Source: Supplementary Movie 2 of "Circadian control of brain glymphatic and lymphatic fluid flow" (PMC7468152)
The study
The authors inject a fluorescent tracer into the cerebrospinal fluid (CSF) of mice and ask whether the movement of this fluid around and into the brain depends on time of day, separately from whether the animal is awake or asleep.

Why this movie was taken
It shows the individual recordings from live C57BL/6 mice under ketamine/xylazine anaesthesia. The skin over the skull is removed and the head is imaged from above, through the skull, with a macroscope. The tracer is bovine serum albumin labelled with Alexa Fluor 647, infused into the cisterna magna (10 µl at 2 µl per min, so the pump runs for the first 5 min). Colour shows pixel intensity, from black (0) to pale yellow (80). Each panel is one mouse. Top row, "Day": six mice, zeitgeber time (ZT) 6-7; bottom row, "Night": five mice, ZT 18-19 (lights on at ZT0, off at ZT12). One image per min for 30 min, starting at pump start. No clock or scale bar is printed.

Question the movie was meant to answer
Where and when does tracer signal appear in each mouse, and how do the mice and the two groups compare?

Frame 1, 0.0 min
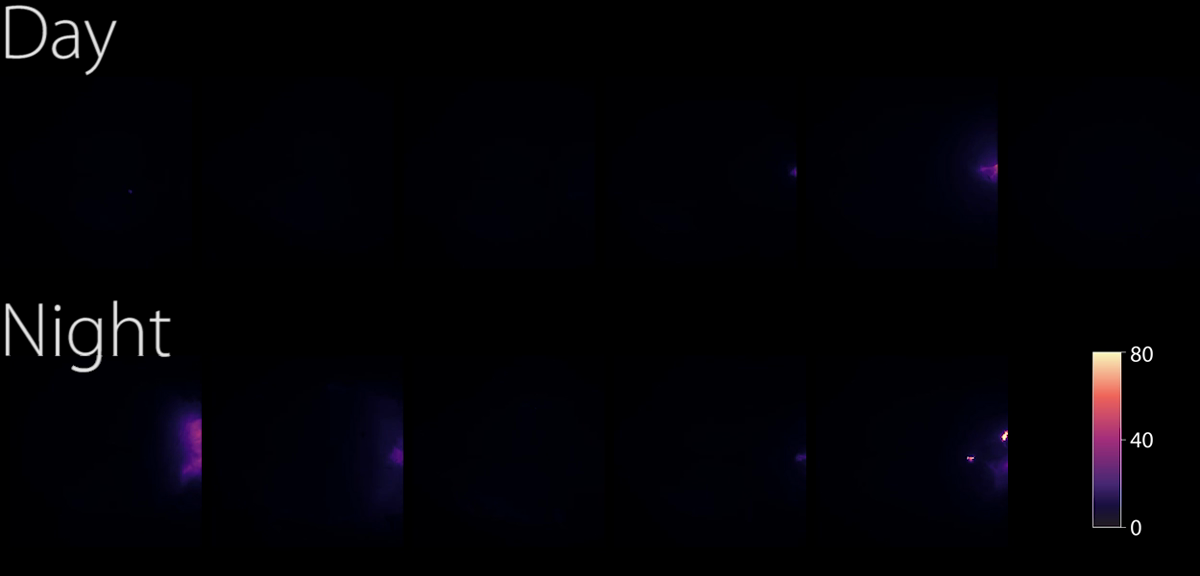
CSF, made largely by the choroid plexus, leaves the ventricles into the cisterna magna and fills the subarachnoid space over the brain. From other work, part of it follows the perivascular spaces of pial arteries, driven at least partly by arterial pulsation, and enters the cortex along penetrating vessels wrapped by astrocyte endfeet rich in aquaporin-4; the rest drains along nerves and through meningeal routes to lymphatic vessels. The albumin tracer, about 66 kDa, largely stays in the fluid, so its arrival over the cortex reports CSF transport. Through intact skull it shows mainly surface and shallow compartments, without separating perivascular fluid from tissue. Because both groups are under the same anaesthetic, a day-night difference would point to circadian timing rather than wakefulness.

At pump start the cortex is essentially free of tracer in all eleven mice. Signal sits only at one edge, presumably the caudal end nearest the cisterna magna: in the fourth and fifth day mice and in the first, second, fourth and fifth night mice, most broadly in the first night mouse. With almost nothing infused yet, this is probably dye in or leaked around the cannula, as are the fifth night mouse's sharp bright spots, so it is no evidence yet of faster night transport.

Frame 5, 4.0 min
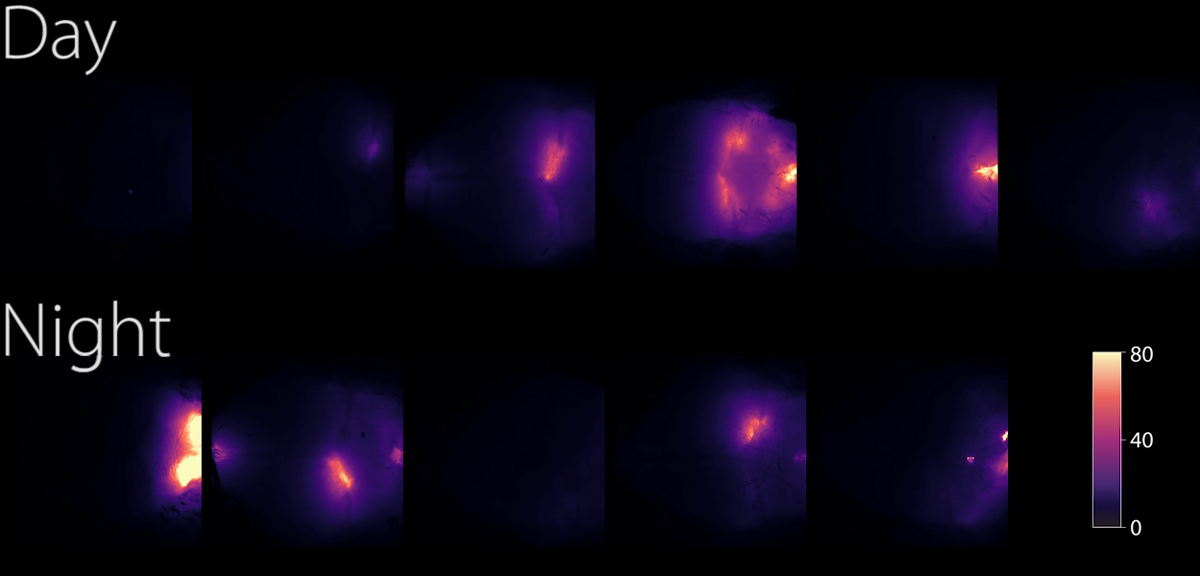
The infused tracer is now spreading through CSF spaces, and it does not advance as a simple front over the cortex. It surfaces in a separate patch ahead of the caudal edge, usually off the midline: at 2 min in the second night mouse, by 3 min in the third day and fourth night mice, and by 4 min, faintly, in the second and sixth day mice. In the fourth day mouse, caudal signal becomes a ring with two bright anterior patches. These lie where the quadrigeminal cistern and pineal recess meet the posterior cortex, so they are probably cisterns fed from below. Rostral signal in the second night mouse and, fainter, the third day mouse, with darker cortex between, suggests ventral flow toward the olfactory region.

The pump probably drives this filling: 2 µl per min far exceeds normal mouse CSF production, about 0.1-0.3 µl per min (PMC7979157). The first night and fifth day mice brighten mainly caudally, the fifth night mouse gains a diffuse caudal glow, and the first day and third night mice stay almost dark. Individual variation exceeds any visible day-night difference.

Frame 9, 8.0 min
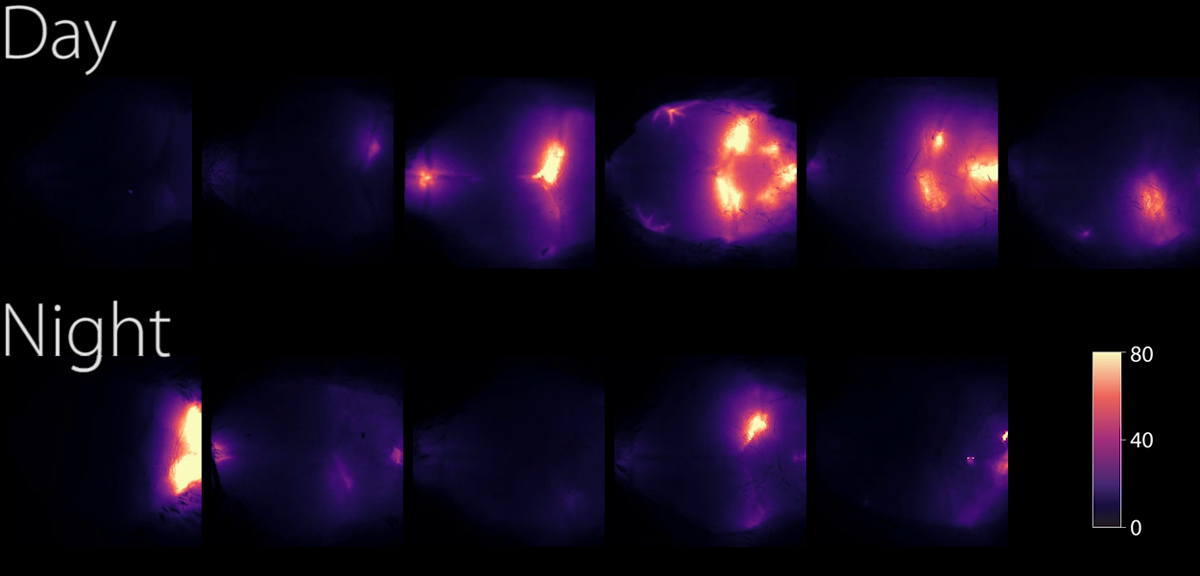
The first periarterial inflow begins just as the pump stops at 5 min. In the fourth day mouse, branching signal emerges at one lateral margin at 5 min and at the other by about 7 min, where middle cerebral arteries climb onto the cortex. A compact lateral spot in the sixth day mouse brightens from about 6 min, probably the same route.

Meanwhile pressure-driven filling gives way to redistribution. The posterior cisterns of the second day mouse and, slightly, the fourth night mouse peak near 5 min and then dim by about a fifth and a tenth, while those of the other filled mice broadly hold. In the second night mouse, posterior signal drops by nearly a third between 4 and 5 min, too fast for tissue clearance; the fluid was probably displaced as infusion pressure fell, perhaps with a small timing offset. Cisterns can also fill late: paired ones appear in the fifth day mouse only from 6 min. Rostral signal strengthens in the third day mouse, consistent with a ventral route toward the olfactory region.

The brightest broad signal is by day, but two day mice remain dimmer than most night mice, and the first night mouse's static caudal brightness shows no forward transport.

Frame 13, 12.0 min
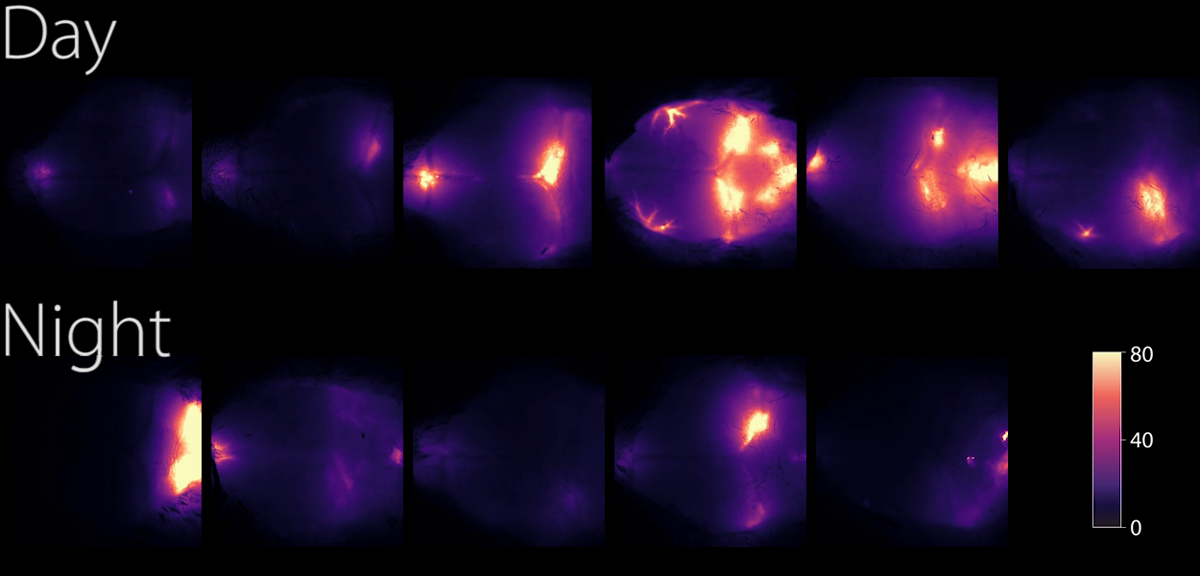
CSF keeps carrying tracer forward well after the pump stopped, and the arteries now stand out as a route. In the fourth day mouse, the branching signal at both lateral margins brightens and reaches further along its branches, one side ahead of the other, while the cortex between it and the posterior cisterns stays much darker. That favours confined flow up the middle cerebral arteries from the ventral cisterns over spread across the surface; arterial pulsation may help, though its power to pump net flow is disputed (PMC6242982, PMC7308311). The sixth day mouse's lateral spot also strengthens into a small, slightly branched focus.

The rostral route opens too: a midline focus in the fifth day mouse brightens steeply from 8 to 11 min, and a fainter one in the first day mouse becomes clear by about 10 min, so that mouse was delayed rather than blocked. The fifth day mouse's posterior cisterns surge until 9 min and then dip by less than a tenth by 11 while the rostral focus still gains, which suggests fluid shifting between compartments.

Night mice change little beyond modest brightening rostrally in the second and laterally, behind the cortex, in the fourth; none shows clear arterial branching. Day mice still overlap with them.

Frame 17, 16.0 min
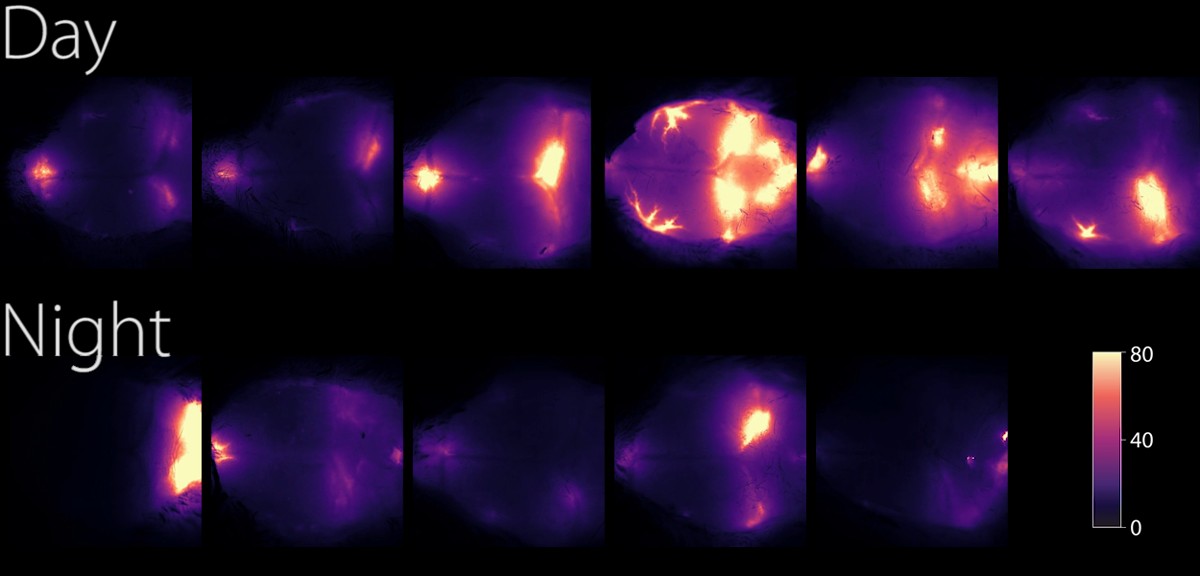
Tracer in the CSF is now travelling along the middle cerebral arteries in several day mice, strongest in the fourth and sixth. In the sixth, the lateral focus brightens every minute and opens into a star of branches, with its base brightest and its arms lengthening onto the cortex, as expected for fluid climbing from the ventral cisterns along a branching artery. The opposite side shows a faint branched streak from about 13-14 min, so both sides carry tracer, but unequally, probably because the ventral cisterns filled asymmetrically. The fourth day mouse's branches also lengthen and thicken. Much fainter streaks appear between 13 and 16 min at both lateral margins of the second day mouse and at one margin of the first, so dim mice use the same route with less tracer.

Fluid is still redistributing from reservoirs below: the first day mouse's rostral focus brightens about 2.5-fold and its faint posterior patches strengthen, confirming late delivery. The fifth day mouse's posterior cisterns hold nearly steady.

Night mice gain slowly. The third strengthens rostrally and posteriorly and shows the first faint lateral foci by 16 min, but no night mouse has clear branches yet. The day advantage is widening, although the first two day mice are still no brighter over the cortex than several night mice.

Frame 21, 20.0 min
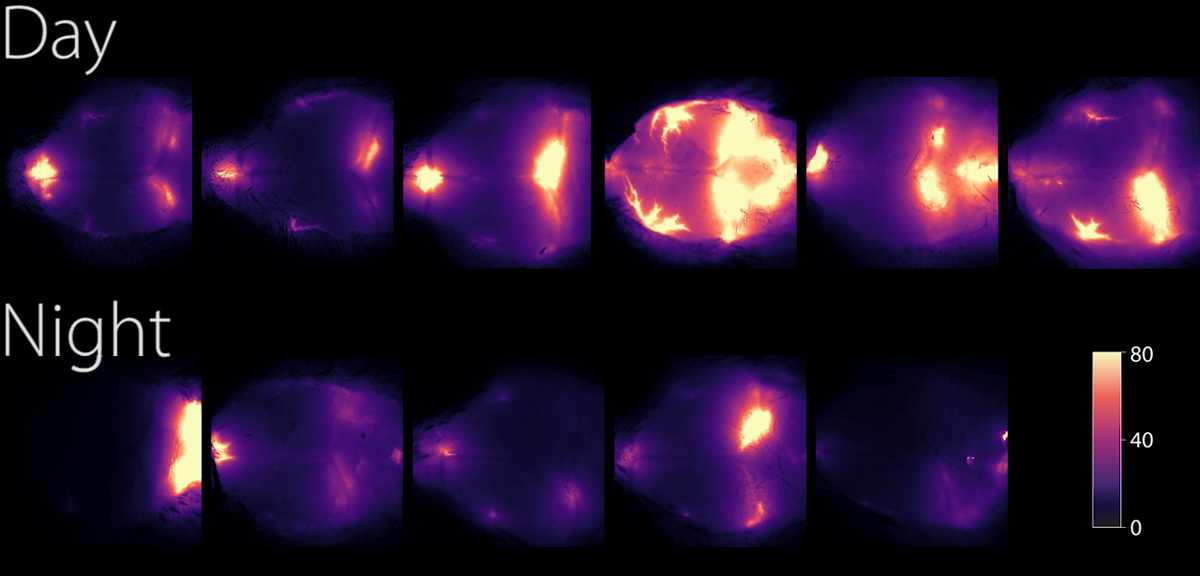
CSF along the middle cerebral arteries is now carrying tracer in more animals, including night mice, which suggests a shared route reached at different times and strengths. In the second day mouse, the streak at one lateral margin becomes distinct and branched, with a weaker one opposite, so transport there was late and weak, not absent. The third night mouse's foci at both lateral margins brighten two- to threefold while its rostral focus strengthens. They resemble the sixth day mouse's early lateral spot but are not yet clearly branched. In the first night mouse, a very faint branching focus appears at one lateral margin from 18-20 min, far ahead of its caudal signal, and the fourth gains a small lateral spot.

In the sixth day mouse, the star enlarges, the opposite arterial streak brightens, and beads appear along the midline by 18-20 min, probably fluid surfacing from the interhemispheric fissure. In the fourth, arterial branches extend and posterior cisterns begin to merge. Its cortex between them brightens too, but light scattered from these saturated regions could mimic tissue entry.

The first day mouse keeps filling, the fifth day and fourth night mice rise slowly, and the fifth night mouse stays dim. Day still leads in extent, with overlap.

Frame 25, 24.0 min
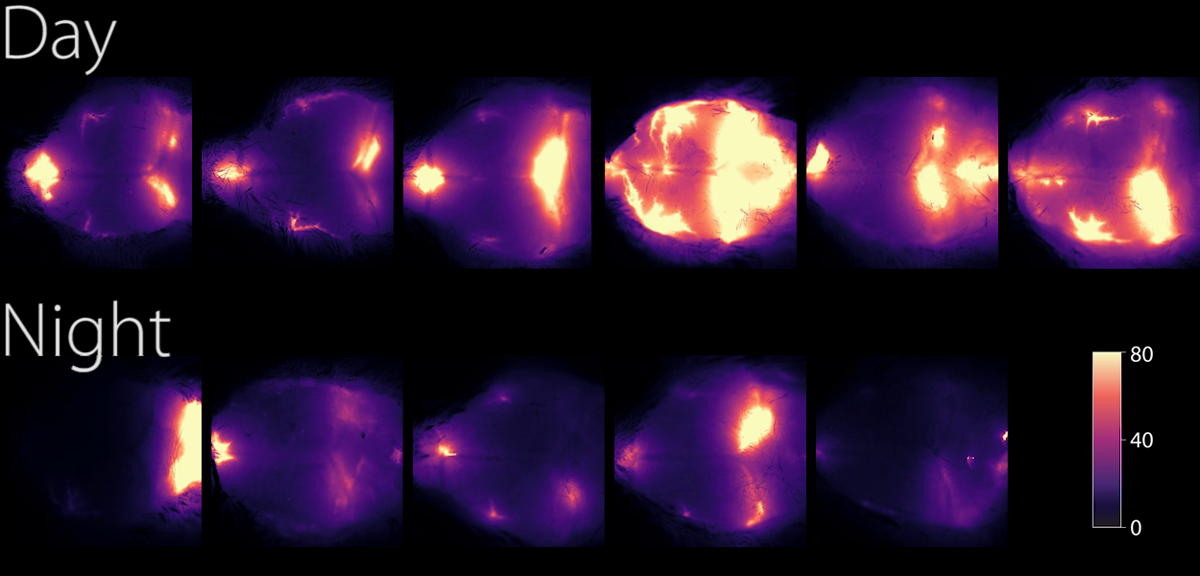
CSF is still carrying tracer along the cortical arteries 19 minutes after the pump stopped, and the arterial pattern now appears in most day mice and in some night mice. In the second day mouse the streaks lengthen and fork. The first and third day mice show streaks at both lateral margins, clearer in the first, and the sixth's star and opposite branch keep growing.

The midline route also strengthens. Beads brighten in the sixth day mouse and in the fourth, where a middle cerebral branch now nearly joins them. Since the beads were visible before that contact became bright, fluid is probably rising from the interhemispheric fissure along anterior cerebral branches, with some perhaps crossing where the two arterial territories meet.

At night, the third mouse's lateral foci roughly double and begin to elongate; they now stand out from nearby cortex about as strongly as the third day mouse's streaks, or more so. The first mouse's very faint focus opens into several arms, so its forward transport is real but weak. The fourth gains lateral foci on both sides, one much fainter, while its posterior cistern widens. The second and fifth night mice show only diffuse, slow brightening, and the fifth day mouse still lacks branches despite bright cisterns.

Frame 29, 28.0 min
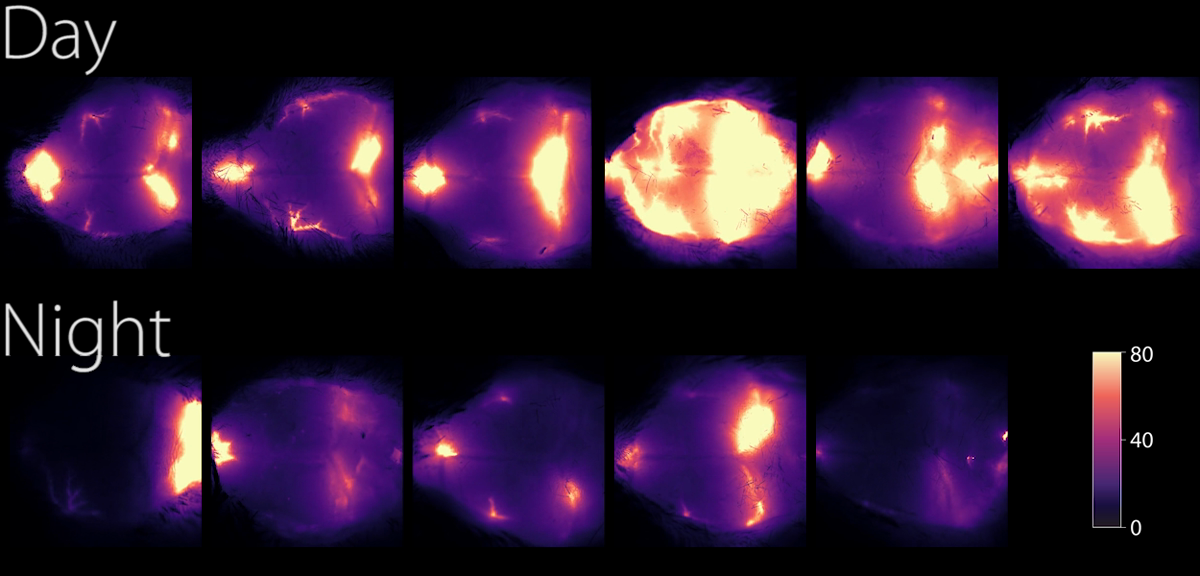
CSF is still delivering tracer along the cortical arteries 23 minutes after the pump stopped, so the reservoirs below are not yet spent. In the sixth day mouse, the midline beads fuse into a nearly continuous streak, as expected if fluid keeps rising from the interhemispheric fissure, and the posterior cistern spreads toward the opposite side. The second day mouse's arterial branches brighten at both lateral margins, so it no longer resembles the dim night mice. In the fourth, saturated territories merge further, and true tissue entry there cannot be told from scattered light.

At night, the first mouse's faint fan sends out longer arms, strengthening the case for late periarterial flow. The third mouse's lateral foci lengthen into short streaks, one of them forked, and the fourth's brighten more slowly. The second and fifth gain little.

Cistern brightness does not predict arterial inflow: the fifth day mouse has had bright cisterns since 9 min but only now gains a trace of signal at one lateral margin, whereas the third night mouse has dimmer cisterns and clear streaks. Glare from bright cisterns may hide weak branches, however. Arterial spread is more extensive by day, which fits time-of-day control, but it is not exclusive to day, and individual variation and uneven delivery still contribute.

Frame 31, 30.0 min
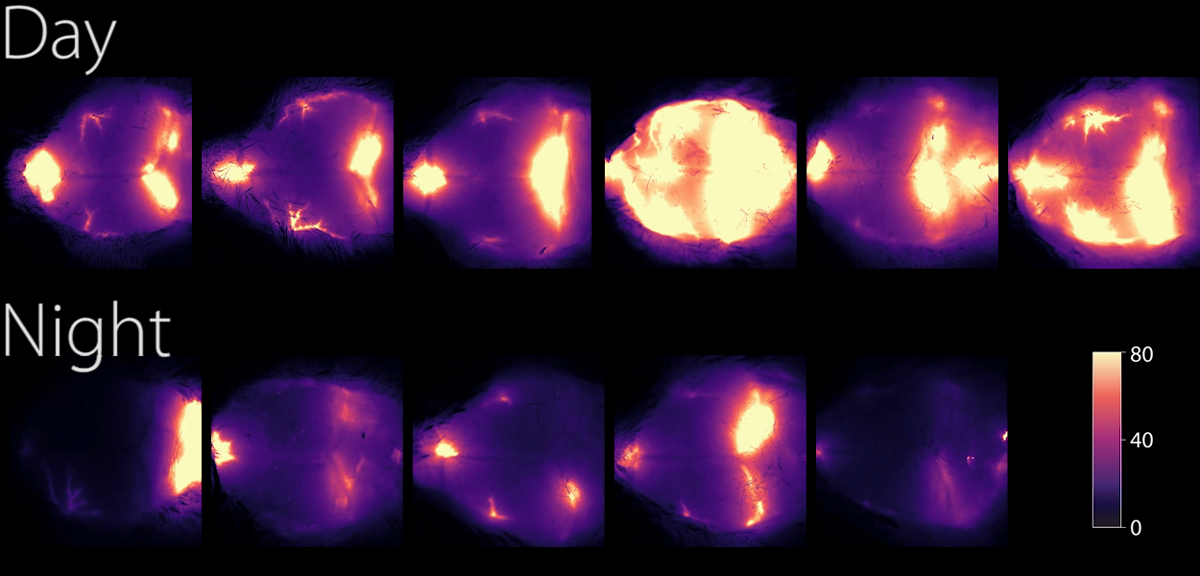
CSF transport has not visibly slowed 25 minutes after the pump ended; most mice keep brightening over the cortex at close to their rate of the previous four minutes. In the sixth day mouse, the midline streak thickens and the larger middle cerebral territory widens, its saturated base merging with the posterior cistern along the lateral margin. The first and second day mice still gain steadily, and the fifth's faint lateral streaks become clearer. The third and fourth night mice also keep rising, at lower rates than most day mice. Only the fourth day mouse gains more slowly, and there the display is saturated, so a real slowdown cannot be judged. Supply from the reservoirs below therefore still exceeds local loss.

By the end, five of six day mice carry clear periarterial streaks or branches and the fifth a faint trace, against short streaks in the third and fourth night mice and a faint fan in the first. The groups thus differ more in amount than in route: typical cortical signal is about twofold higher by day. Shared anaesthesia makes wakefulness an unlikely cause and fits circadian control, although animals kept on a light-dark cycle cannot separate an internal clock from light. Groups are small, delivery is uneven, and a surface view cannot measure entry into deeper tissue.

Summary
CSF carries the albumin tracer from the cisterna magna through the subarachnoid cisterns, then along pial arteries onto the cortex. From other work, arterial pulsation moves this fluid (PMC6242982), though whether it pumps net flow is disputed (PMC7308311), and aquaporin-4 in astrocyte endfeet supports exchange with tissue (PMC6307855). At pump start the cortex was nearly free of tracer. By 2-8 min, fluid surfaced in posterior cisterns and rostrally rather than as one advancing front; a few cisterns dimmed around pump stop, probably as infusion pressure fell. Transport then continued without the pump. Branching signal, probably along middle cerebral arteries, appeared in the fourth day mouse at 5-7 min and the sixth by about 12-14 min. Fainter streaks followed in the second and first day mice by 14-16 min and the third by about 20 min, with only a trace in the fifth near the end. Midline signal, probably from the interhemispheric fissure, appeared in the fourth and sixth from about 18-20 min. Night mice used the same route later or more weakly: lateral foci in the third from about 16 min became short streaks, the fourth gained smaller ones, and the first a faint fan from about 18-20 min. At 30 min most mice were still brightening at an undiminished rate.

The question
The movie answers this partly. Signal starts caudally, in posterior cisterns or rostrally, then appears at the lateral arteries and, in two day mice, clearly along the midline. At 8 min the groups overlap: the first and second day mice are dim, while the fourth night mouse has a bright cistern. The groups separate later: by 30 min median display intensity over the cortex is about twofold higher by day, and day stays higher without the extreme fourth day mouse. Periarterial signal is clear in five of six day mice and faint in the fifth, but it also appears in three of five night mice, so the difference is in amount and timing rather than presence. With anaesthesia shared, this favours a time-of-day effect beyond sleep or wakefulness. An independent ex vivo analysis under the same anaesthetic also reports daily rhythms of CSF influx (PMC7528110), partly using earlier circadian data. However, delivery varies, bright areas saturate, only two time windows on a light-dark cycle are shown, and surface light cannot measure deep tissue entry.

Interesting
Cistern filling and arterial inflow can separate. The fifth day mouse has bright cisterns from 9 min but only a faint late arterial trace, whereas the second day and third night mice develop clear streaks from modest cisterns. Entry into periarterial spaces may be regulated separately, ventral cisterns may fill differently out of view, or glare may hide weak branches. Moderately sure; test with dynamic contrast MRI plus recordings of arterial pulsation and blood pressure.

Inflow is often lopsided: the sixth day mouse's two middle cerebral territories fill unequally, and the fourth night mouse's posterior cistern is brighter on one side. The asymmetry is clear, its cause uncertain: anatomy, head tilt or cannula angle. Test by repeating infusions with controlled tilt and cannula angle.

A rostral focus grows or persists long after pump stop in most mice, including dim ones. It could supply anterior cerebral arteries or hold fluid leaving toward the nose, a major outflow route in mice under this anaesthetic (PMC8855808); the view cannot tell which. Test by imaging nasal and cervical lymphatics, with and without blocking the cribriform plate, by day and night.

